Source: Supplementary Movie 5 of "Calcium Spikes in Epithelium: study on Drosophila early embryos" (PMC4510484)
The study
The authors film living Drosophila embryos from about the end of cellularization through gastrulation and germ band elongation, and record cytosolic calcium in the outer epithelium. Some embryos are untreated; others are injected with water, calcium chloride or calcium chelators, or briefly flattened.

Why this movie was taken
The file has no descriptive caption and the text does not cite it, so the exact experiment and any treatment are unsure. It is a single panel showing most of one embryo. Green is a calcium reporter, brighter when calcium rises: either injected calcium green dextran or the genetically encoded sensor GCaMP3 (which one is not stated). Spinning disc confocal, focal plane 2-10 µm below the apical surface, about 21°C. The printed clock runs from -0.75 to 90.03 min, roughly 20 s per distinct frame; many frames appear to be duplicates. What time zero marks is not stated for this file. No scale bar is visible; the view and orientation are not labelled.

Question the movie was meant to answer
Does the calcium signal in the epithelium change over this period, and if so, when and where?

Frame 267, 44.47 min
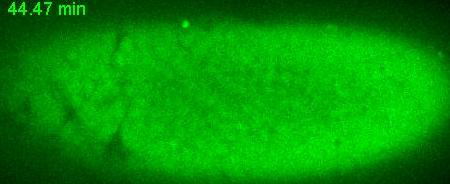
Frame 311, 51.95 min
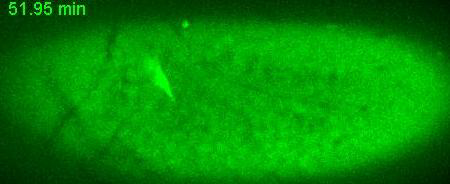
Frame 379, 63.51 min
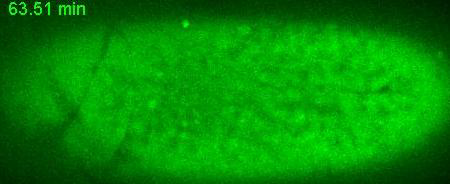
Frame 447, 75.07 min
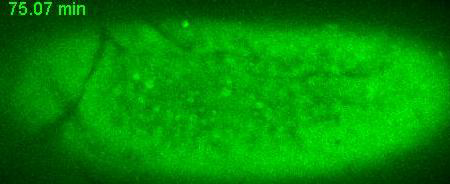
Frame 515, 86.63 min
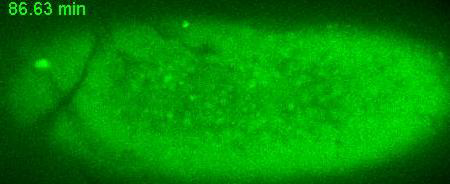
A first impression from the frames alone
The epithelium switches from almost no calcium bursts to continual scattered bursts at about 40 min. Seen: the notes record no strong burst before 39.71 min, although midgut movement, dorsal folding and two groups of rounded, probably mitotic cells had already occurred. At least 58 follow in the next 50 min, at scattered sites. Bursts are much brighter than the tissue, so the slow dimming of the sheet is unlikely to have hidden earlier ones. Inference: the tissue becomes competent to fire, rather than firing whenever it bends. Possible causes are new zygotic expression of receptors, channels or gap junction proteins, filling of the ER store, completion of the first post-blastoderm division in each region, or delayed loading after an injection. The first bursts start as the rounded head cells are blending back into the sheet, but bursts also occur far from the head. The treatment is unknown, so phototoxicity or a slow treatment effect remains possible.

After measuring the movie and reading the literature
Late start of calcium flashes in one embryo
In this one fly embryo 0 of 44 counted single-cell calcium flashes came in the first 40 minutes and all came in the next 50, but the paper already reports that flashing rises during gastrulation and other embryos flash earlier, so this looks like one late-starting embryo rather than a general switch.

The test that would settle the interpretation, onset aligned by stage in several uninjected embryos, cannot be run on these files, and early focus cannot be checked independently.

What is seen is clear. In this laterally viewed embryo single cells flash brightly, but only late: 0 of 44 bursts precede 39.71 min by a fixed rule, after removing by hand one head cell that stayed bright for some 44 frames while drifting beside a furrow. A stricter rule needing no removal gives 0 of 25. Cell-sized spikes pasted into the early frames, with clipping, were recovered almost as often as in late ones, so dimming does not explain the silence. Early cell texture is weaker, which counts against full confidence before 20 min; from then on rounded cells are resolved individually and still none flashes. A uniform rate or a linear rise through the film is rejected, a steep cubic rise is not. Late onset is shown; 'switch' is one possible shape.

The idea that the tissue becomes competent at this age is not supported. Figure 5 shows firing in blastula-stage embryos, all six maps in Figure 6C contain early spikes, and Movie 3 starts at 24-26 min, just after its furrow closes. In Movie 4 an embryo given 100 mM CaCl2, with no fold in view, fires from the first frame (its stage is my inference). None of this excludes a private change within this one embryo.

The developmental rise itself is published: Figure 7 and its text put peaks at 39 and 31 min after tissue movement starts, with decline afterwards. This embryo is later than that average, with 11 of 44 bursts in its last ten minutes. Spike counts run from 0 to 192 among embryos, so a late individual is unsurprising, and Movie 1 also starts fairly late. The cause is untested. A delayed effect of preparation or injection is the main rival, since pressure, water and calcium promote spikes; age and light exposure cannot be separated.

Two side results. The supplement captions this film as the Figure 6B embryo, but that panel is ventral, is tied by its legend to Movie 3 and contains early spikes, so the caption appears mistaken. And bursts before 56 min are mostly anterior, 11 of 13 against 12 of 31 later; this split was made after seeing the data and weakens to p=0.057 under the strictest rule, so it is only a lead.

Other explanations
(1) Delayed trigger in this embryo (preparation pressure, slow injection effect, calcium load): about 20%. For: flattening and 1 nl water raise spike number; after 1 M CaCl2 spikes begin as baseline recovers, 10 min-1 h later. Against: no treatment is documented for this file; no large baseline fall precedes onset. Untested. (2) Cumulative light: about 7%. For: age and exposure cannot be separated in one movie. Against: spiking falls to near zero late in the paper's 5-h recordings. (3) Detection or focus artefact: about 5%. For: weak early texture. Against: near-complete synthetic recovery and resolved rounded cells from 20 min without bursts. (4) Stage-gated competence in all embryos at this age: about 3%, contradicted by earlier spikes in other embryos. (5) Spiking follows the first post-blastoderm division region by region: could overlap with the best explanation, untested without a nuclear marker. For: early bursts mostly anterior (11 of 13), where rounded head cells had just appeared. Against: the posterior rounded group at 20-25 min is not followed by any burst for about 15-20 min.

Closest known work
PMC4510484 (source, opened) is the nearest: same phenomenon and same developmental increase (Fig 7). Differs: its mean onset is earlier and activity is near zero by about 90 min. Left as new: only the timing in this one embryo. PMC10918254 (opened at passages): Xenopus wound-evoked calcium waves are better developed in gastrulae than blastulae; evoked, frog. PMC5317010 (opened at passages): spikes and waves in Drosophila imaginal discs with a latent period after adding fly extract; later tissue, stimulated. PMC2814847 (search listing only, not opened): calcium elevation at tissue boundaries in Xenopus gastrulation.

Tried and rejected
Looked for hidden early bursts at lower thresholds: the ones inspected are edges and rounded cells. Tested dimming and clipping with pasted spikes and repeated frames. Tried to match Movie 5 to Fig 6B/6C by timing colours: no match. Automatic scoring of Movies 1-3 was unusable because movement gives false blobs and was replaced by viewing. Six literature searches gave no closer paper than the source. Correction to my first version: the persistent head cell passed only the 0.30/100 rule (its area, 105 px, fails 0.35/120).

